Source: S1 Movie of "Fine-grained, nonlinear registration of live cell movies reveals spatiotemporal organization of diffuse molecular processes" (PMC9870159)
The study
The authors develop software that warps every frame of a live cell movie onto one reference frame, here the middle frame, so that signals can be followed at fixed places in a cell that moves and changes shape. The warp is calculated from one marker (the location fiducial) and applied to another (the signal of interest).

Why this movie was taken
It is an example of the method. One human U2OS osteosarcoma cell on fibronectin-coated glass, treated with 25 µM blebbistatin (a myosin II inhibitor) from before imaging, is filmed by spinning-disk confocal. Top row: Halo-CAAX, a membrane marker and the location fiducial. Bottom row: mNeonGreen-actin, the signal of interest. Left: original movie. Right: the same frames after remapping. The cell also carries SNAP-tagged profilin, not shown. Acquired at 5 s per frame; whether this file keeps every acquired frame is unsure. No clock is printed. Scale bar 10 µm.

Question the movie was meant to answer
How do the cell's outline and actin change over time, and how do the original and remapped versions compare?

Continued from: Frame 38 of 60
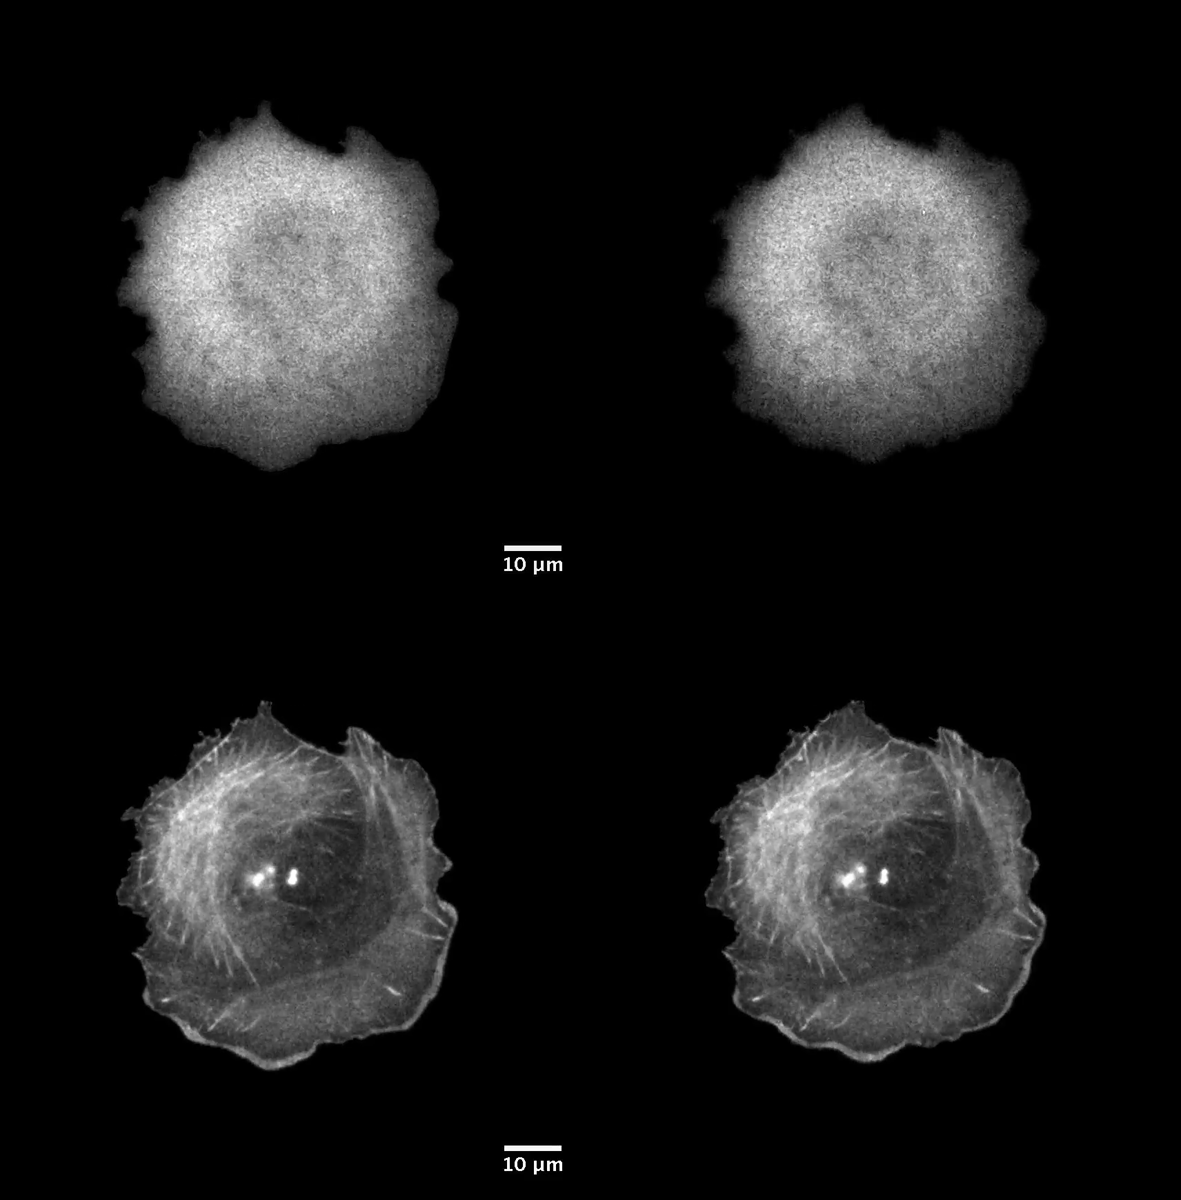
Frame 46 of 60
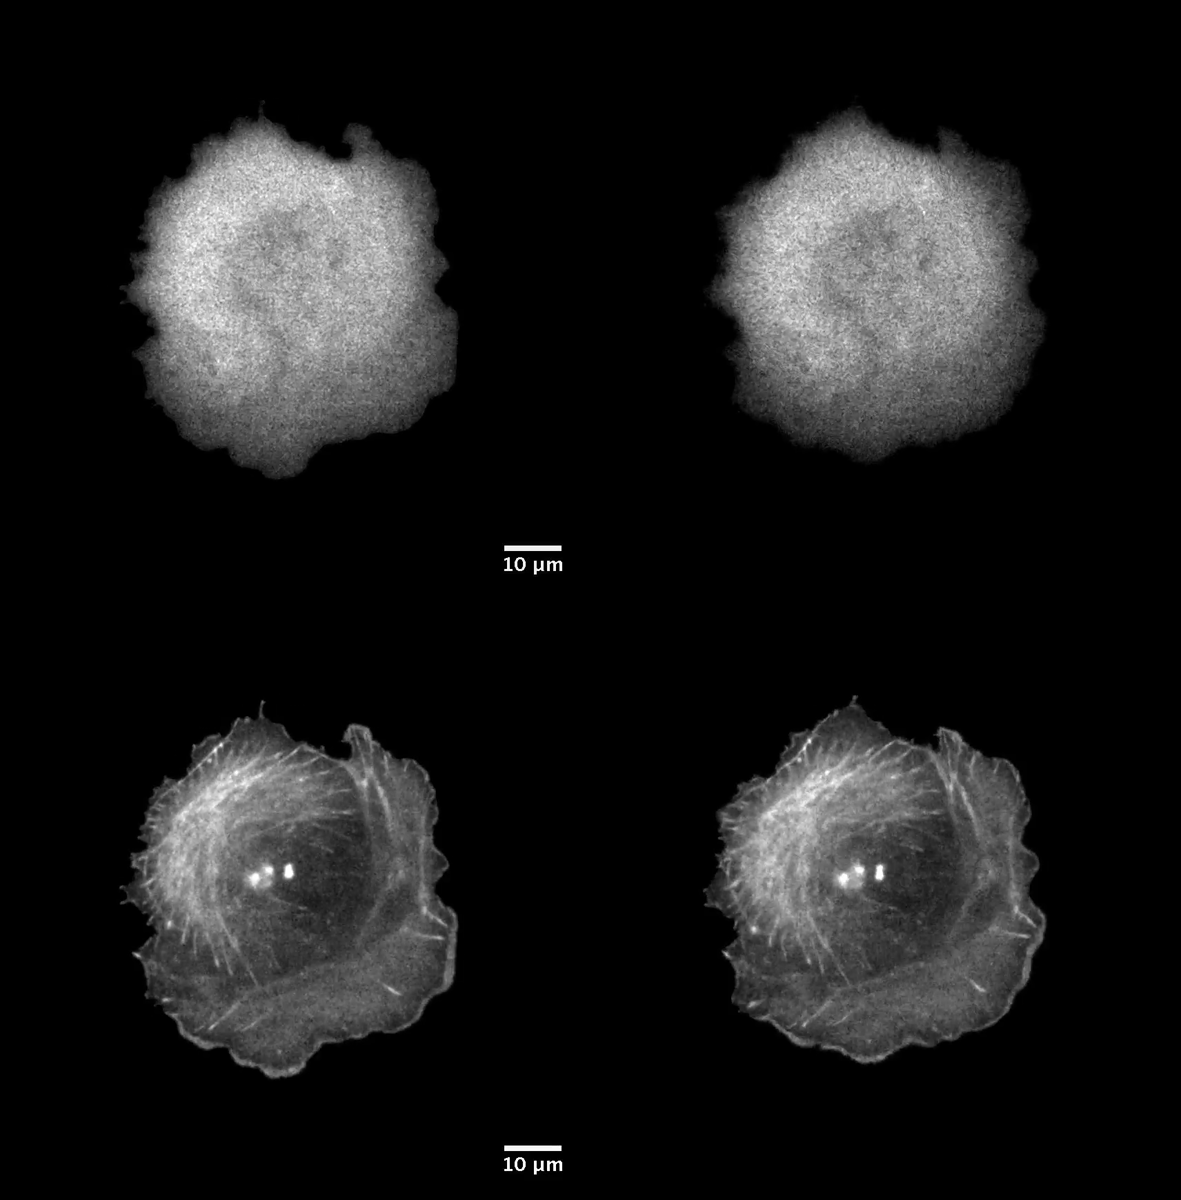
The cell narrows its bottom protrusion, pushes out its lower-right corner and withdraws on the opposite side. The mNeonGreen-actin band first broadens on the central bulge, then thins as the tip gains 1 to 1.5 µm. One flank of the bulge holds thick actin and then withdraws within a few frames, so the smooth front of the last note breaks into lobes. Assembly probably now outpaces membrane tension only locally. The lower-right corner moves out by about 2 µm behind a thick actin rim on its side-facing edge, so assembly is probably continuing to push there.

The left and upper-left margins pull in by roughly 1 to 2 µm, and by about 4 µm where a knob is lost, and the top peak recedes behind a thin spike, probably a retraction fibre still attached to the glass. Beside the right shoulder, the notch deepens around a narrow neck held by actin strands. With myosin II inhibited, tension acting on poorly supported membrane could drive this.

The rods behind the bottom front stay put, strengthening the case for anchorage. To the right of the nucleus, a second diffuse strand separates from the band that ends at the lower-right bundles and starts to bow toward the nucleus, as the earlier strand did, which suggests recurrent inward flow.

The remapped copy spreads the withdrawn left margin back out and flattens the bottom lobe, so actin there can be compared without the shape change.

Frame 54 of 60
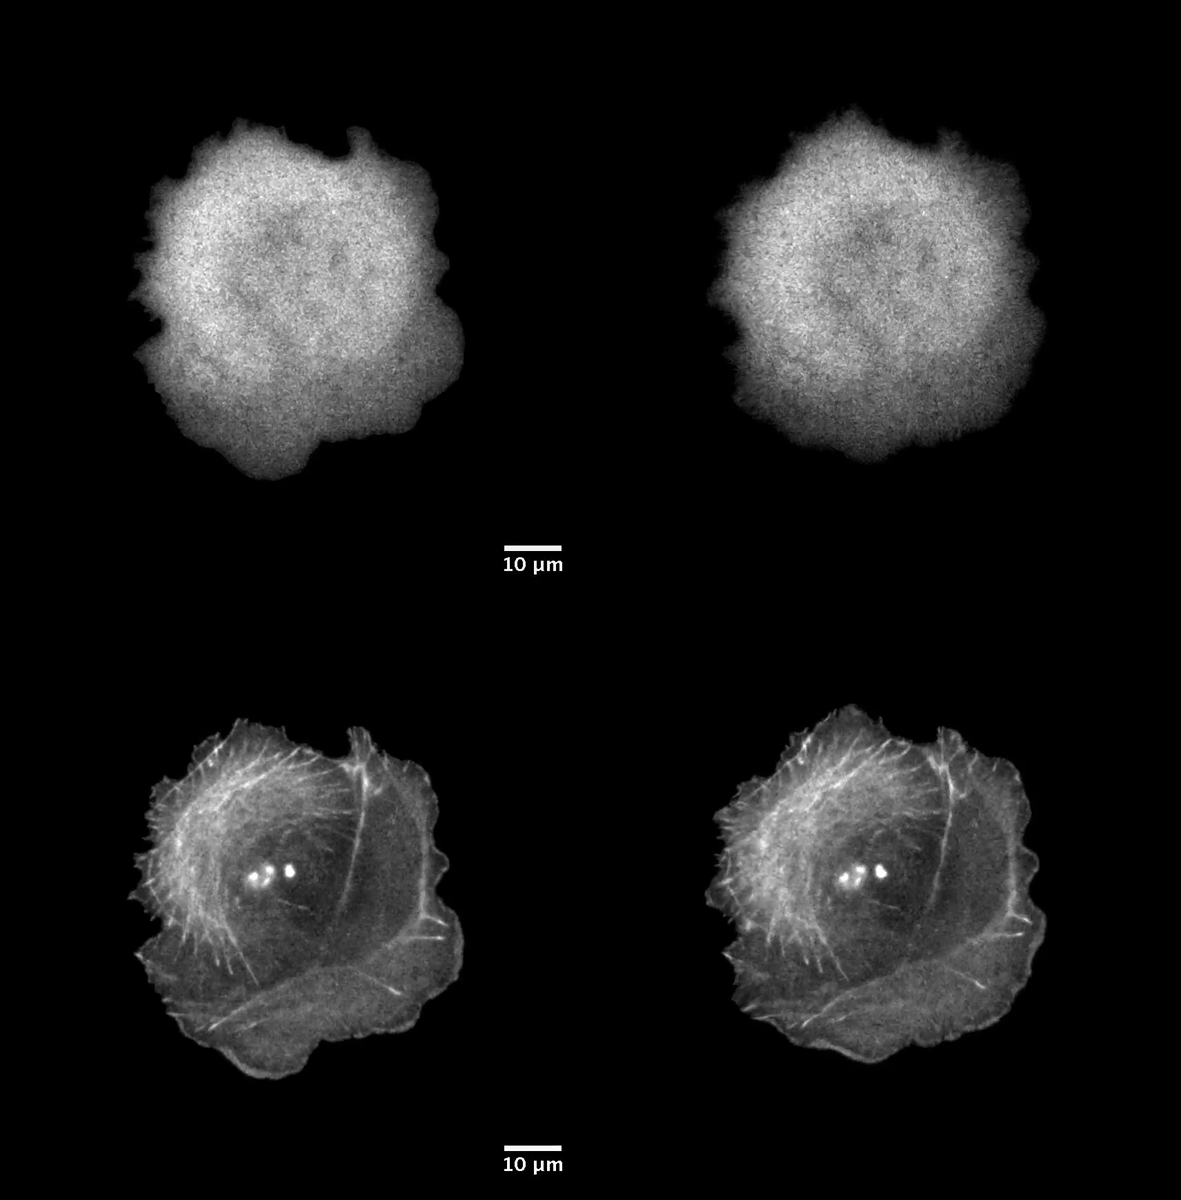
The cell sweeps a second actin strand across to its nucleus while protrusion shifts toward the lower-right corner. The diffuse strand gathers into one sharp cable from the right shoulder toward the lower actin arc, straightening as it moves about 7 µm toward the nucleus and then slows. Continuous movement followed by straightening suggests inward flow plus tension, from filament bundling or residual myosin II activity. Blue light degrades blebbistatin (PMC4886532), and in fibroblasts recovering from blebbistatin, concave arcs move rearward and become thicker and straighter (PMC3396643), though this movie does not test that. The bright actin clusters at the nuclear border stay crisp, so a focus shift explains this less well.

The lower-right corner rounds outward by another 1 to 1.5 µm even as its mNeonGreen-actin rim thins, so a sparser network still suffices to advance it. The bottom lobe shifts sideways but its tip hardly advances. The rods behind these fronts keep their outer ends while lengthening inward, as anchored bundles recruiting filaments would, and the lower arc sharpens where they meet it. The left margin withdraws further, and the spike at the top shortens and disappears, fitting a retraction fibre.

The remapped copy flattens the corner and lobe but keeps the cable, so its formation is not merely cell-shape change.

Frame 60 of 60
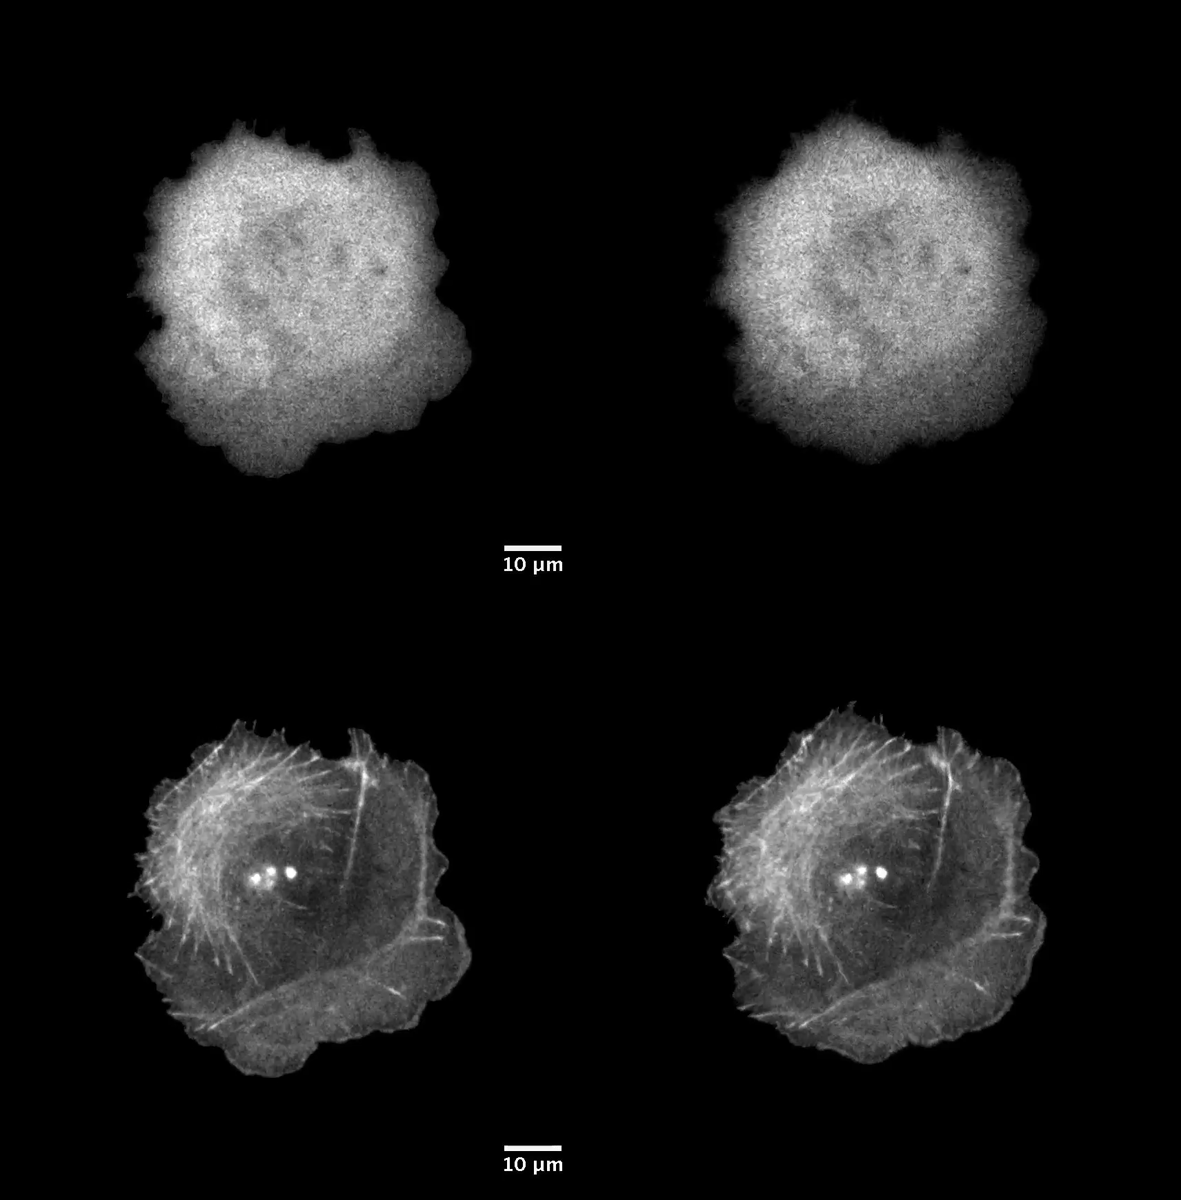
The cell keeps pushing at its lower-right corner while its other fronts stall. The corner gains roughly another 1.5 µm although its mNeonGreen-actin rim stays thin and dim, so a narrow network can evidently drive sustained advance. The bottom lobe draws back slightly as its actin rim fades, consistent with disassembly and membrane tension now outweighing assembly. The anchored rods hold position as the corner moves beyond them.

The cable beside the nucleus stops moving, fades from its lower end and remains as a shorter, straight segment at the right shoulder. The fading is gradual, without obvious recoil, so disassembly or movement out of the focal plane seems likelier than snapping, and the case for strong tension weakens. Along the top, the margin withdraws between short spikes, probably bundles or retraction fibres.

The remapped copy removes the corner's advance but preserves the cable's loss, separating edge movement from actin turnover or out-of-focus motion inside the cell.

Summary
This cell moves its edge by locally building actin networks that push the membrane, while membrane tension and disassembly pull quiet sectors back. Blebbistatin should leave little myosin II pull. The file appears to keep every third acquired frame: a companion movie of the same cell, listed at 5 s per frame, has three frames for each one here. Each step is thus about 15 s and the whole about 15 min.

The top protruded first (by 1.5 min), then stalled. Activity moved to the bottom and lower right (3 min), the lower left restarted (5 min), and the bottom and lower-right corner advanced together (7–9 min). From about 11 min the bottom narrowed to a lobe and by 13–15 min the corner led. The bottom and lower right each gained about 6 to 9 µm, while the left and upper left lost about 3 to 7 µm. Spread area stayed within about 2% of its starting value as the outline's centre moved about 4 µm, so retraction roughly balanced protrusion. A disc without a front ended lopsided; the companion movie calls frames 1–22 before, and frames 39–60 after, symmetry breaking.

mNeonGreen-actin usually thickened at advancing edges and thinned at stalled ones, but the last corner advanced behind a thin rim. Inside, the network flowed inward: an arc behind the bottom edge moved about 6 µm rearward as the edge advanced, and two strands swept toward the nucleus, the second becoming a straight cable that partly faded. Radial bundles sharpened, and stationary rods lengthened to meet the arc.

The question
The movie answers clearly that the outline remodels and that remapping largely holds it fixed: original outlines differ in frames 1, 14, 46 and 60, while remapped ones nearly match frames 30–31, where the two versions coincide. The exceptions are a lower-right notch that stays open in the remapped copy until about frame 12, and small mismatches at spikes and notches along the top. Remapping shows that rim actin rises and falls at fixed edge positions (frames 1, 14, 30), and that the arc and cable arise without being products of shape change (frames 46–60).

It answers only partly how actin drives motion. The warp stretches texture along the bottom in frame 1 and alters distances, so speeds and bundle lengths need the original. A fixed outline does not prove accurate interior alignment, and focus shifts remain uncorrected.

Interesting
1. Arcs and strands flow inward despite blebbistatin: slowly behind the bottom edge (about 1 µm/min, frames 7–34) and faster beside the nucleus (about 5 µm/min, frames 46–51), while rods outside the arc stay fixed. In 3T3 lamellipodia, rearward movement slows little under blebbistatin (PMC5299216), so polymerization may drive the slow flow; the faster sweep and straightening may need residual or light-restored myosin (PMC4886532). In U2OS cells, arcs linked to adhesion-anchored dorsal bundles are known (PMC4714978), and the rods resemble these. The motion is clear; the cause is a guess. Test with a paxillin marker, a photostable blebbistatin derivative or ROCK inhibition, and laser cutting.

2. Protrusion ends opposite the crescent of radial bundles, whose neighbouring margin withdraws. Bundles might sequester actin or limit branching, giving polarity with little myosin. The association is moderately clear in one cell; causation is weak. Test with edge-velocity maps across many cells, Arp2/3 or formin inhibition, and the unshown profilin channel.

3. Bright actin clusters beside the nucleus persist and become three or four compact spots (frames 1–60). They could be actin on endosomes, podosome-like structures, label aggregates or drug precipitate. Persistence is certain; identity unknown, and focus may sharpen them. Test with z-stacks, FRAP, phalloidin, and cortactin or endosome markers.

